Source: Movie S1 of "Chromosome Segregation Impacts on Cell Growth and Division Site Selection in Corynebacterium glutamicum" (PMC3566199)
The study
The authors film single cells of the rod-shaped bacterium C. glutamicum in microfluidic chambers, measuring elongation, the position of division septa and the timing of divisions, in strains with and without the chromosome partitioning genes parA and parB.

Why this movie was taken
It shows the DivIVA-mCherry strain (CDC010, derived from RES 167), with parA and parB intact, the comparison strain for the deletion mutants. DivIVA-mCherry (red), expressed from the native promoter, is used to mark cell poles and division septa. Grey is a transmitted-light image of the cells. DNA is not labelled. Cells grow in flowing BHI medium at 30°C in a CellASIC B04A chamber. Single panel; one image every 5 min, for a stated total of 5 h (the file has 59 frames). No clock or scale bar is seen in the frames supplied. The paper does not identify the straight-edged structure at left or the rows of small dots.

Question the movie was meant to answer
How do individual cells of this strain grow, and where and when do they divide?

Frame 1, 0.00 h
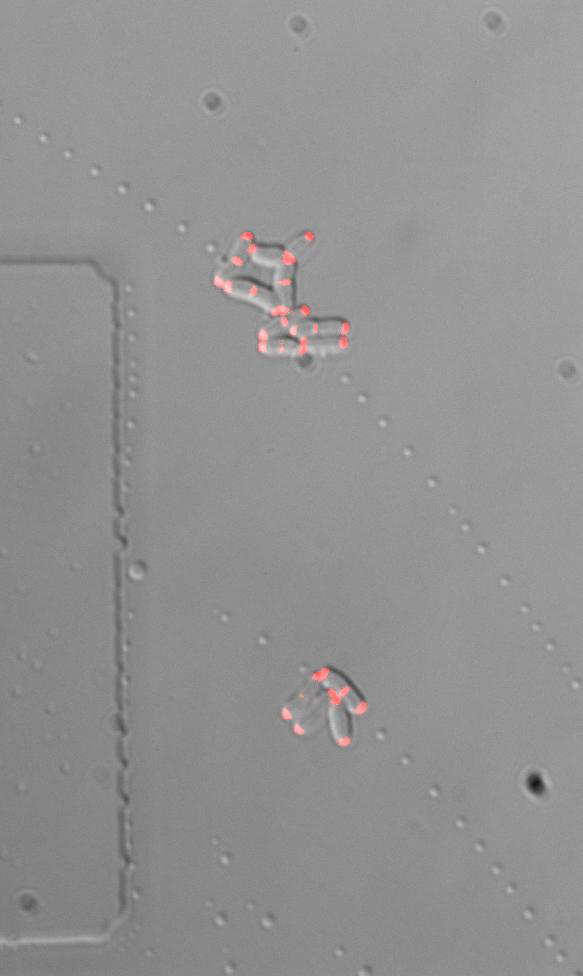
Corynebacterium glutamicum is a rod that grows at its tips. Other work shows that it lacks MreB, the scaffold many rods use to build side wall, and that DivIVA instead gathers at the poles and recruits the machinery that inserts new peptidoglycan there. What draws DivIVA there is debated: curved membrane is the classic answer, while recent work in this species favours partner proteins and self-assembly (PMC12393619). DivIVA also collects at division septa, so each completed septum gives both daughters a new pole ready to grow. Polar DivIVA also tethers ParB bound near the chromosome origin, while ParA helps segregate the origins. This species has no known Min or nucleoid-occlusion system, so chromosome partitioning may help place the septum. With parA and parB intact, this strain sets the baseline for elongation, septum position and division timing.

The cells are already cycling out of step, in one cluster of roughly ten rods and a smaller one of about four or five. DivIVA-mCherry caps nearly every visible pole, and several rods also carry a cross-band, some near the middle and others possibly off-centre, marking probable septa. A rod in each cluster has only a faint band, perhaps an early stage of DivIVA recruitment. Sharp angles between rods joined at bright DivIVA foci fit the snapping separation known in this genus, which leaves sisters hinged at their new poles. A single frame cannot yet show growth rates or which pole is older.

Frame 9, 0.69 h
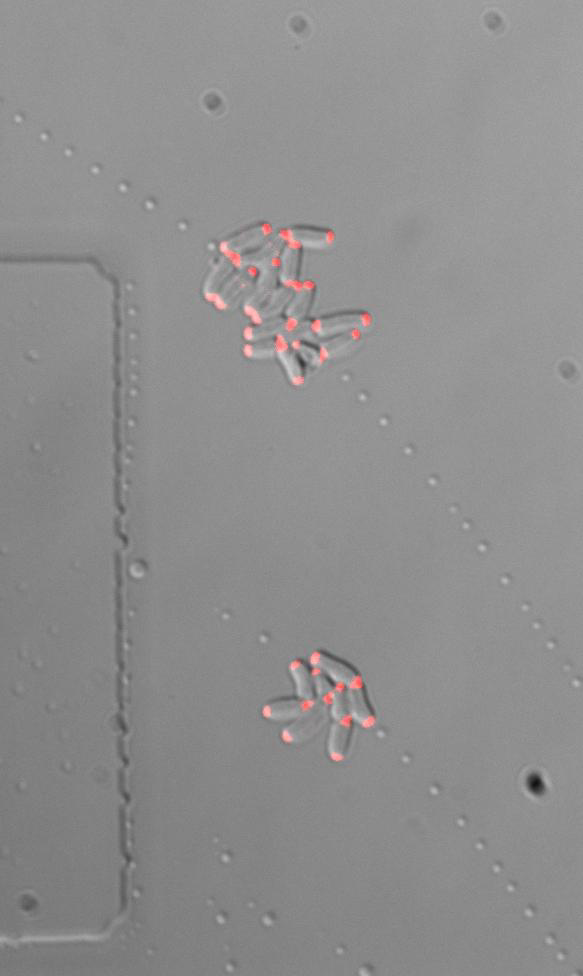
The rods are completing divisions that were already under way, and the bands of DivIVA-mCherry seen at the start now prove to have marked real division sites. In the upper cluster, the banded rods of the open ring swing apart at their bands by about 0.26 h, and a lower rod follows near 0.43 h. Each separation turns one band into DivIVA-capped poles on two sisters, which often stay hinged or fold side by side. These pivots take only one or a few frames, whereas elongation is gradual. That contrast fits a sudden break of the outer wall layers after the septum is built, though the wall itself is not visible.

The faint band in the lower cluster strengthens before its rod splits at about 0.43 h, supporting early DivIVA recruitment. A neighbouring rod without a band gains one by about 0.26 h. Faint internal specks in some upper rods may be the next sites forming. Both clusters have grown, the lower to about eight cells.

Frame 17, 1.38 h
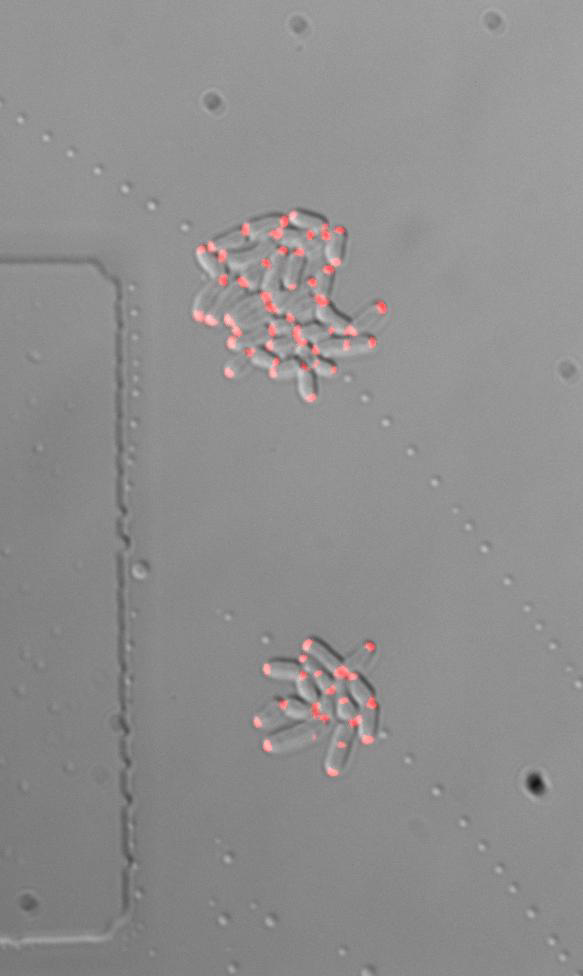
The cluster is now into a fresh round of septation, and several cells show the order of events: the rod lengthens, DivIVA gathers inside it, then the sisters snap apart. In the upper cluster, the rod projecting on the outer right side gains a faint DivIVA-mCherry band near its middle by 0.95 h. The band is strong at 1.03 h, and the rod is bent into hinged sisters by 1.12 h. The top rod shows its speck a frame or two earlier and splits in the same interval. A lower-left rod takes longer, from a faint band at 1.03 h to separation by 1.38 h. The earlier internal specks do often precede bands, supporting them as early division sites.

DivIVA probably arrives once other division proteins or the ingrowing septum mark the site, so the band need not be the first step of division. The lower cluster divides too: its top and right-hand rods snap at their bands between 1.03 and 1.21 h and two left-hand rods follow by 1.38 h. One of its rods now has a clear near-central band while a neighbour has a speck nearer the inner pole, so placement looks only approximately medial. Cell number has risen by half or more in each cluster, still without synchrony.

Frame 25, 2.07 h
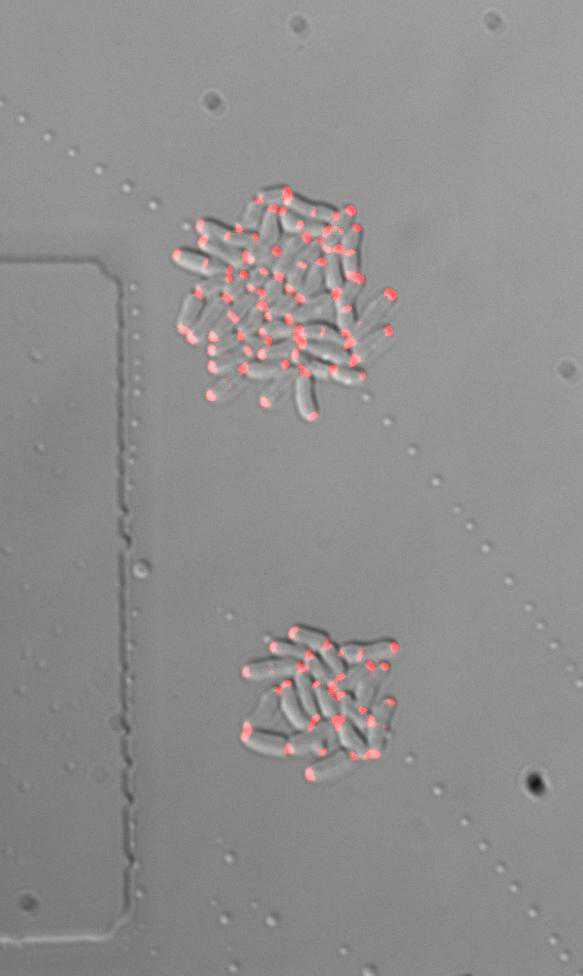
Septation is now spreading through groups of neighbouring rods at nearly the same time. Along the left flank of the upper cluster, side-by-side rods lengthen with few internal marks until faint DivIVA-mCherry specks appear across several of them from about 1.64 h. These become strong foci by 1.98 h, and shorter cells then lie there. The neighbours are probably close relatives born together, so timing looks locally similar although the clusters as a whole remain asynchronous.

In the lower cluster, the rod with the near-central band snaps by 1.47 h. Its neighbour keeps the speck near its inner end, which brightens by 1.64 h, but a second band then appears nearer mid-length. It is this later band at which the rod hinges, by 1.98 h. The rod thus seems to carry two DivIVA-marked sites at once, and the first to be marked is not the first to break, so an internal focus alone does not tell when or where a rod will separate.

The rod projecting from the bottom of the upper cluster lengthens by roughly 40% without a clear band, showing growth that precedes visible septation. Divisions also pack the clusters, filling the upper one's right-hand notch.

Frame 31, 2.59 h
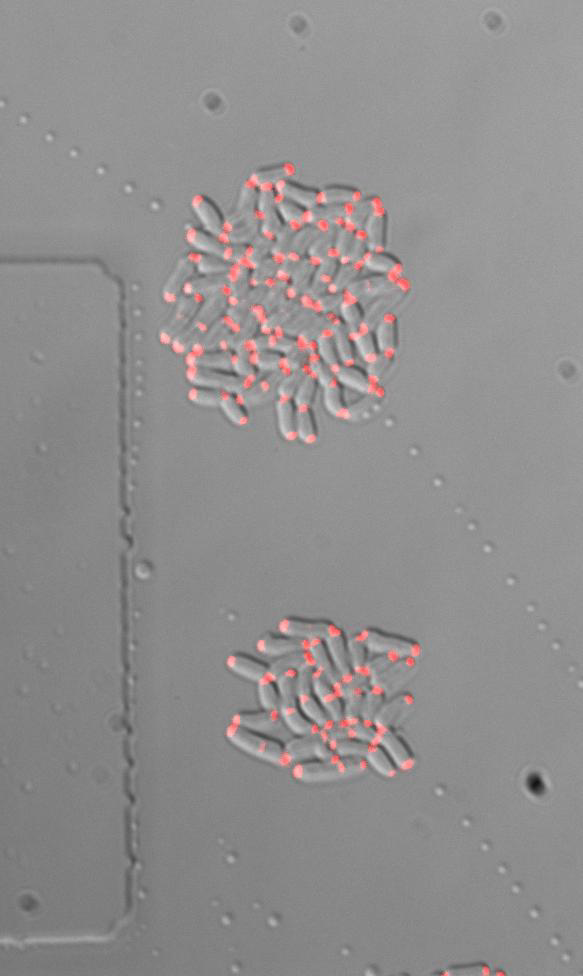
The rods keep elongating and dividing out of step, with neighbours again septating close together. The rod projecting from the bottom of the upper cluster gains a faint DivIVA-mCherry band at about 2.16 h, clear by 2.24 h, confirming that its earlier growth preceded septation. Its left-hand neighbour is banded by 2.24 h and swings alongside by 2.41 h, perhaps pushed by packed relatives. At 2.59 h neither pair has clearly snapped apart.

The lower-left rod completes the sequence: its band appears at 2.16–2.24 h and its daughters hinge by 2.50 h, roughly 15–20 minutes later. On the lower right flank, specks strengthen into bands by 2.33 h, then shorter sisters pivot apart by 2.50 h.

In the lower cluster, the bottom rod lengthens by about a third and now carries a band nearer its inner pole, while the lower-left rod's new band is closer to mid-cell. Septum position thus still varies with ParA and ParB present.

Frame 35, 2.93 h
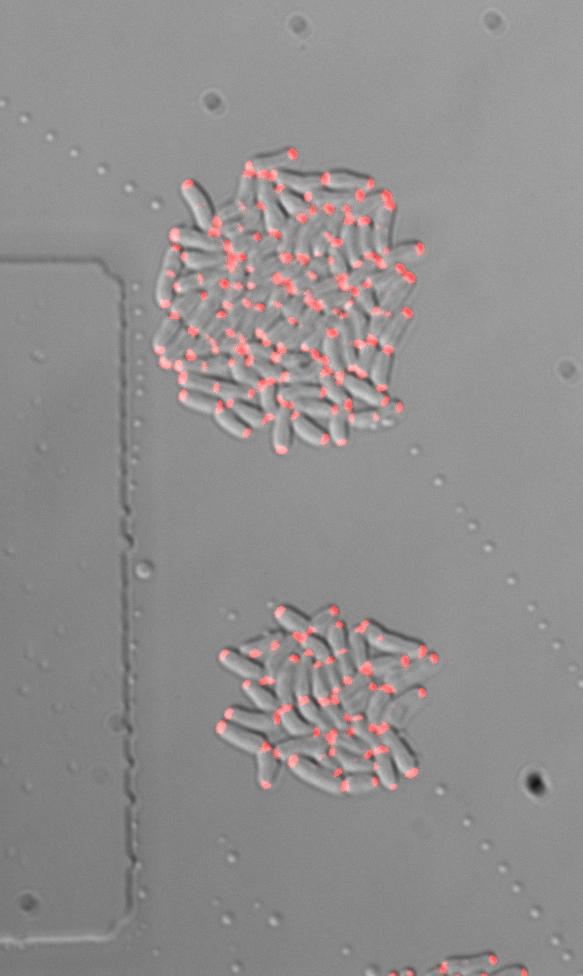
The banded rods left unseparated at 2.59 h now complete division. At the bottom of the upper cluster, the paired rods splay at their DivIVA-mCherry bands from about 2.67 h, and by 2.76 h their outer daughters point in different directions. Their faint bands date from about 2.16 h, so they took roughly 30 minutes to separate, longer than the lower-left rod. Septum completion probably varies between cells, or packed neighbours may resist the final pivot.

In the lower cluster, the lower-left rod snaps by 2.76 h, its inner daughter swinging sharply outward. The bottom rod bends at its off-centre band, leaving one sister about twice as long as the other: septum position seen beforehand predicts daughter size. The top rod becomes a hinged V by 2.93 h.

Meanwhile, the upper-left projecting rod lengthens by about a sixth and shows only a faint speck at the end. On the lower-left flank, adjacent rods gain faint bands almost together, from 2.84 h, again suggesting relatives with similar cycle timing.

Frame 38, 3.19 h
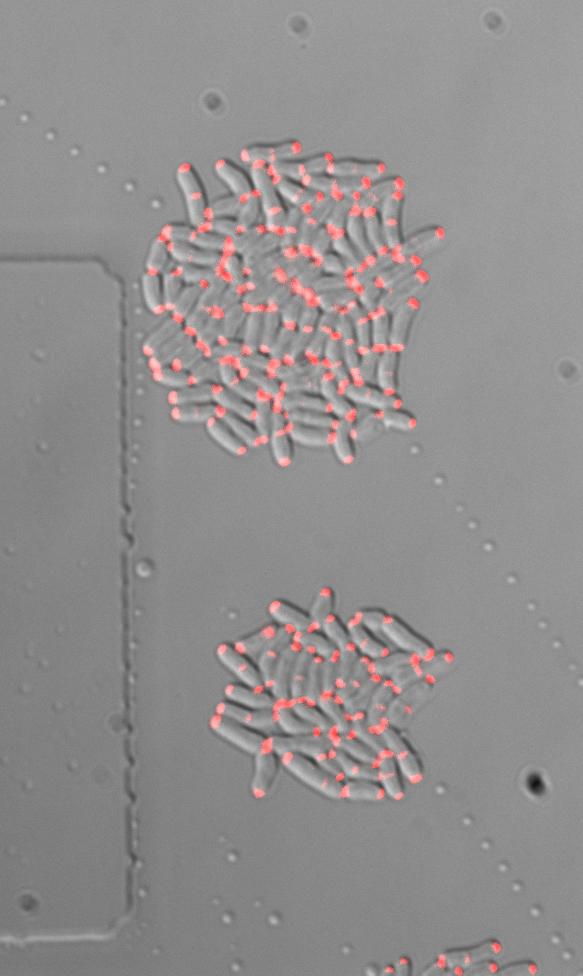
The two steps of separation are now visible apart: sisters first snap into a hinge, and later the hinge itself gives way. At the top of the upper cluster, the rod hinged beneath the uppermost one detaches by 3.19 h and swings outward with a free DivIVA-capped pole, probably as the last wall connection fails under crowding.

The upper-left projecting rod's faint speck becomes a near-central band by 3.02–3.10 h, confirming that elongation preceded septation, but it has not snapped. The left-flank rod goes further: its mid-cell band, already present at 2.93 h, has become a bend at that site by 3.19 h. In the lower cluster, the upper-right rod hinges into apparently shorter inner and longer outer sisters, while parallel central rods gain specks together.

Some cells look pale, including one at the upper cluster's lower right edge and another on the lower cluster's right side. They lie along the one slant at which this shadowed imaging gives rods little contrast, so paleness here is no sign of lysis.

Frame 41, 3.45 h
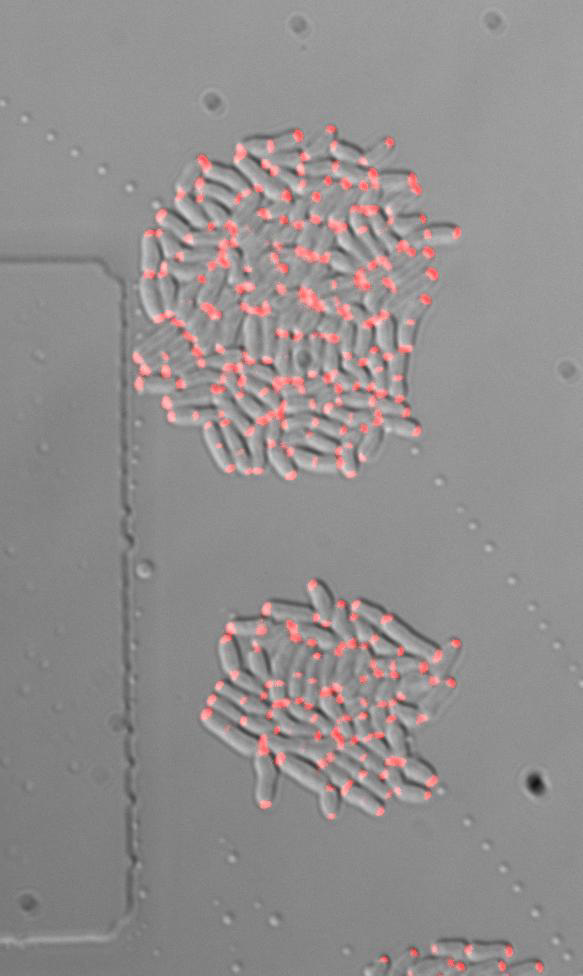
The packed colony is still dividing on its local schedules, while crowding now reorients whole cells. The upper-left projecting rod snaps at its near-central DivIVA-mCherry band by 3.28 h, within about 15 minutes of the band becoming clear, and its outer daughter folds against a neighbour. At the bottom of the upper cluster, parallel rods that were largely unmarked at 3.19 h show aligned internal foci by 3.36 h, again fitting closely related cells with similar cycle timing. A long right-edge rod gains only a faint band, so its elongation preceded visible septation.

The pale cell at the upper cluster's lower right edge is still intact at 3.45 h, with DivIVA at its lower pole, and still lies on the low-contrast slant. The round, dark-rimmed profile that shows near the upper cluster's centre by 3.36 h lies where a dark mark sat just outside the cells at 0 h. It is therefore probably a fixed chamber feature seen through the cells, not a cell tipped on end.

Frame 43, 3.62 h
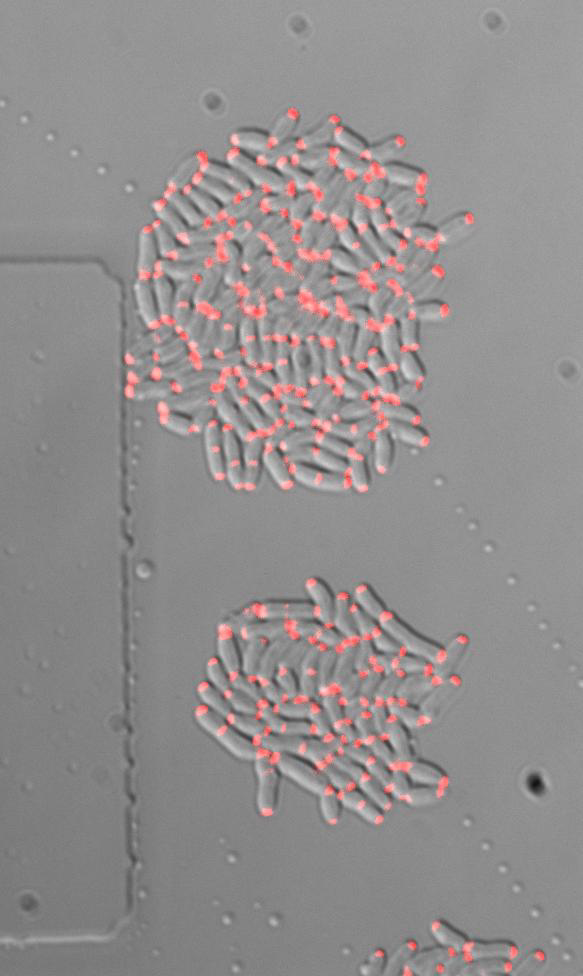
Division at the colony margins is again outpacing the crowded interior in visible pivoting. The upper cluster's top-left rod, already banded with DivIVA-mCherry at 3.45 h, snaps by 3.53 h, and its outer daughter swings upright. The long right-edge rod, whose band was then faint, breaks by 3.62 h, its outer daughter turning outward. At the bottom edge of the field, a third group's end-to-end rods fold into a V by 3.53 h. Free space probably lets margin cells turn widely after the wall breaks.

Inside the upper cluster, two parallel rods near its centre go from unmarked to faint specks at 3.53 h and an aligned row of foci by 3.62 h, so septation proceeds there without obvious pivoting. The bottom parallel rods keep their aligned bands but have not snapped, showing again that band-to-separation time varies. The lower cluster's top rod gains only a faint internal band.

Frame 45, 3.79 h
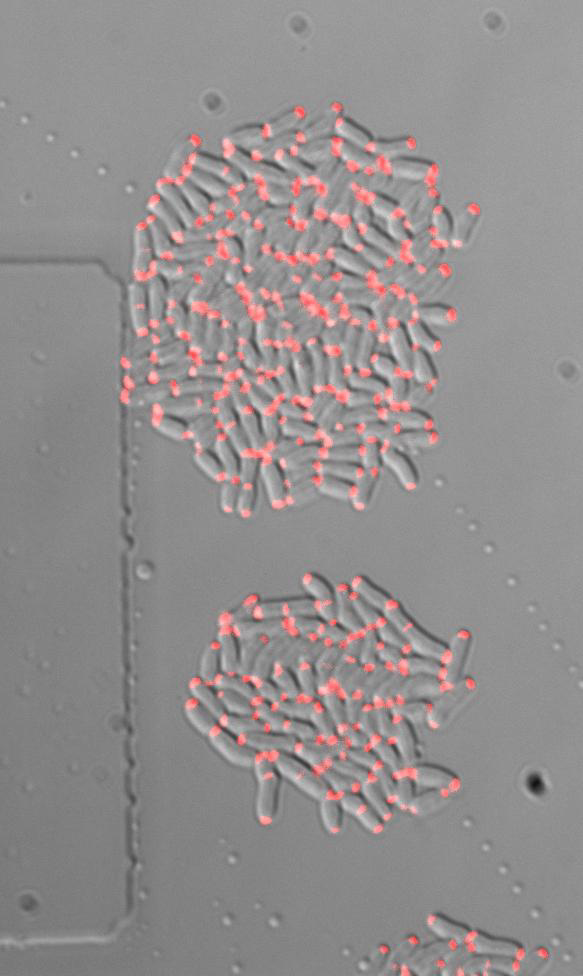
The bottom parallel rods of the upper cluster, banded but unbroken at 3.62 h, now separate. By 3.71 h the left-hand rods have divided at their DivIVA-mCherry bands, and the outer daughters splay. The sideways-lying rods beside them become a stack of short cells with aligned poles. Foci date from about 3.36 h in the sideways rods and 3.45 h in the left-hand ones, so separation took roughly 15–20 minutes, and these probable relatives broke within a frame or two of each other. The stacked sisters stay nearly in line, so confinement can hide the pivot even when division is complete; in Mycobacterium smegmatis, physical confinement likewise favours straight over V-shaped separation (PMC4999543).

On the right edge, an inner neighbour of the projecting rod swings upright, probably pushed outward by growth behind it. Left-margin rods now show faint mid-cell bands, starting the next local round of septation, while the lower cluster mainly elongates and spreads.

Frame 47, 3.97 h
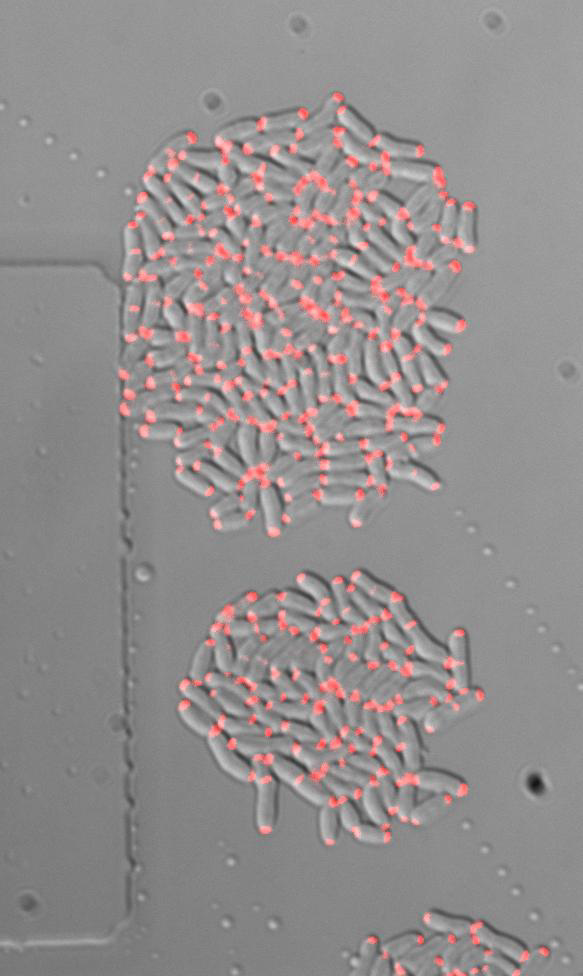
The left flank is moving through its next round of septation, while recently divided cells at the margins are being turned. The faint DivIVA-mCherry marks seen there at 3.79 h become clearer bands by 3.97 h in several upright left-edge rods. Faint bands also appear across the parallel rods above them, but none has clearly snapped. This again fits relatives with similar cycle timing.

At the bottom of the upper cluster, the two downward-pointing daughters swing sideways, already tilting by 3.88 h, and nearby rods now fan out around a knot of new poles. A lower-right rod also pivots outward. Continued elongation behind these hinged cells probably pushes them. In the lower cluster, one bottom rod turns sideways by 3.88 h, and the top rod's faint band strengthens.

The right-edge rod, pale while it slanted, regains full contrast as it swings upright with both DivIVA caps in place. Its paleness was thus an effect of orientation in this shadowed imaging, and the cell stayed intact throughout.

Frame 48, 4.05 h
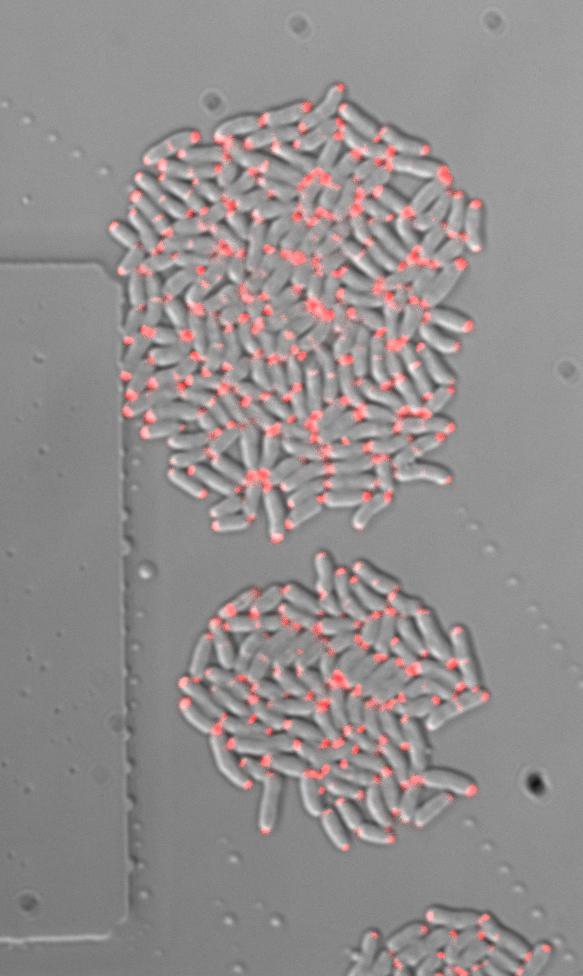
The left flank's latest round of septation begins to end in separation. The outermost upright rod beside the corner of the straight-edged structure carried a near-central DivIVA-mCherry band at 3.97 h. It is now a V of similar-sized sisters hinged at that site, with both free poles pointing outward. The break fell within one 5-minute interval. Its neighbours keep faint or clear bands but remain straight, so probable relatives need not separate in the same frame.

In the lower cluster, the long bottom rod bends sharply and its outer part turns downward, probably a daughter released at a completed septum, while the adjacent edge rod tilts. A top-edge rod also swings upright; growth behind it probably helps push it outward.

Across the field the cells look more sharply outlined and DivIVA foci fainter and more diffuse than 5 minutes earlier. That is probably a change of focus rather than loss of DivIVA, so small foci should not be judged absent here.

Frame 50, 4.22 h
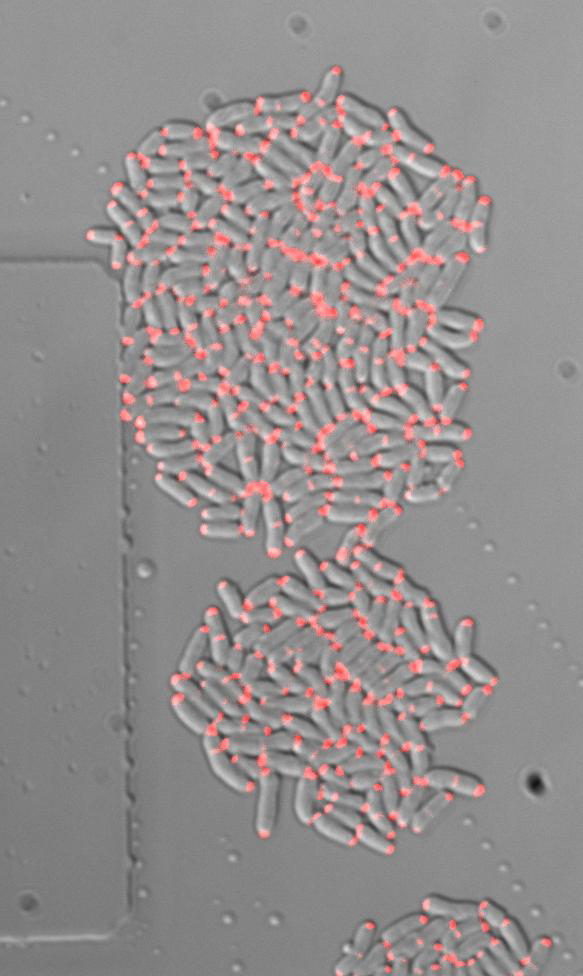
The colonies' margins divide in a burst, and their expansion now closes the gap between the upper and lower clusters. On the lower cluster's right edge, two long adjoining banded rods break one after the other: the lower one is already bent at its band by 4.14 h, and the upper one, straight then, hinges by 4.22 h. They may be relatives, but their breaks fall in successive 5-minute intervals. The upper cluster's top-left rod is hinged by 4.14 h, and its lower-right projecting rod bends by then and folds further by 4.22 h. Inside the upper left flank, parallel rods give way to shorter cells with aligned DivIVA-mCherry foci and little pivoting, as expected if neighbours confine the sisters.

Short rods with DivIVA at their poles now bridge the two clusters, though their parentage is unclear. The V beside the corner of the straight-edged structure has shifted outward and its outer sister lies sideways, probably pushed by growth behind it. The lower cluster's lower-right projecting rod has just gained a faint internal band, so septation is still starting as other divisions finish.

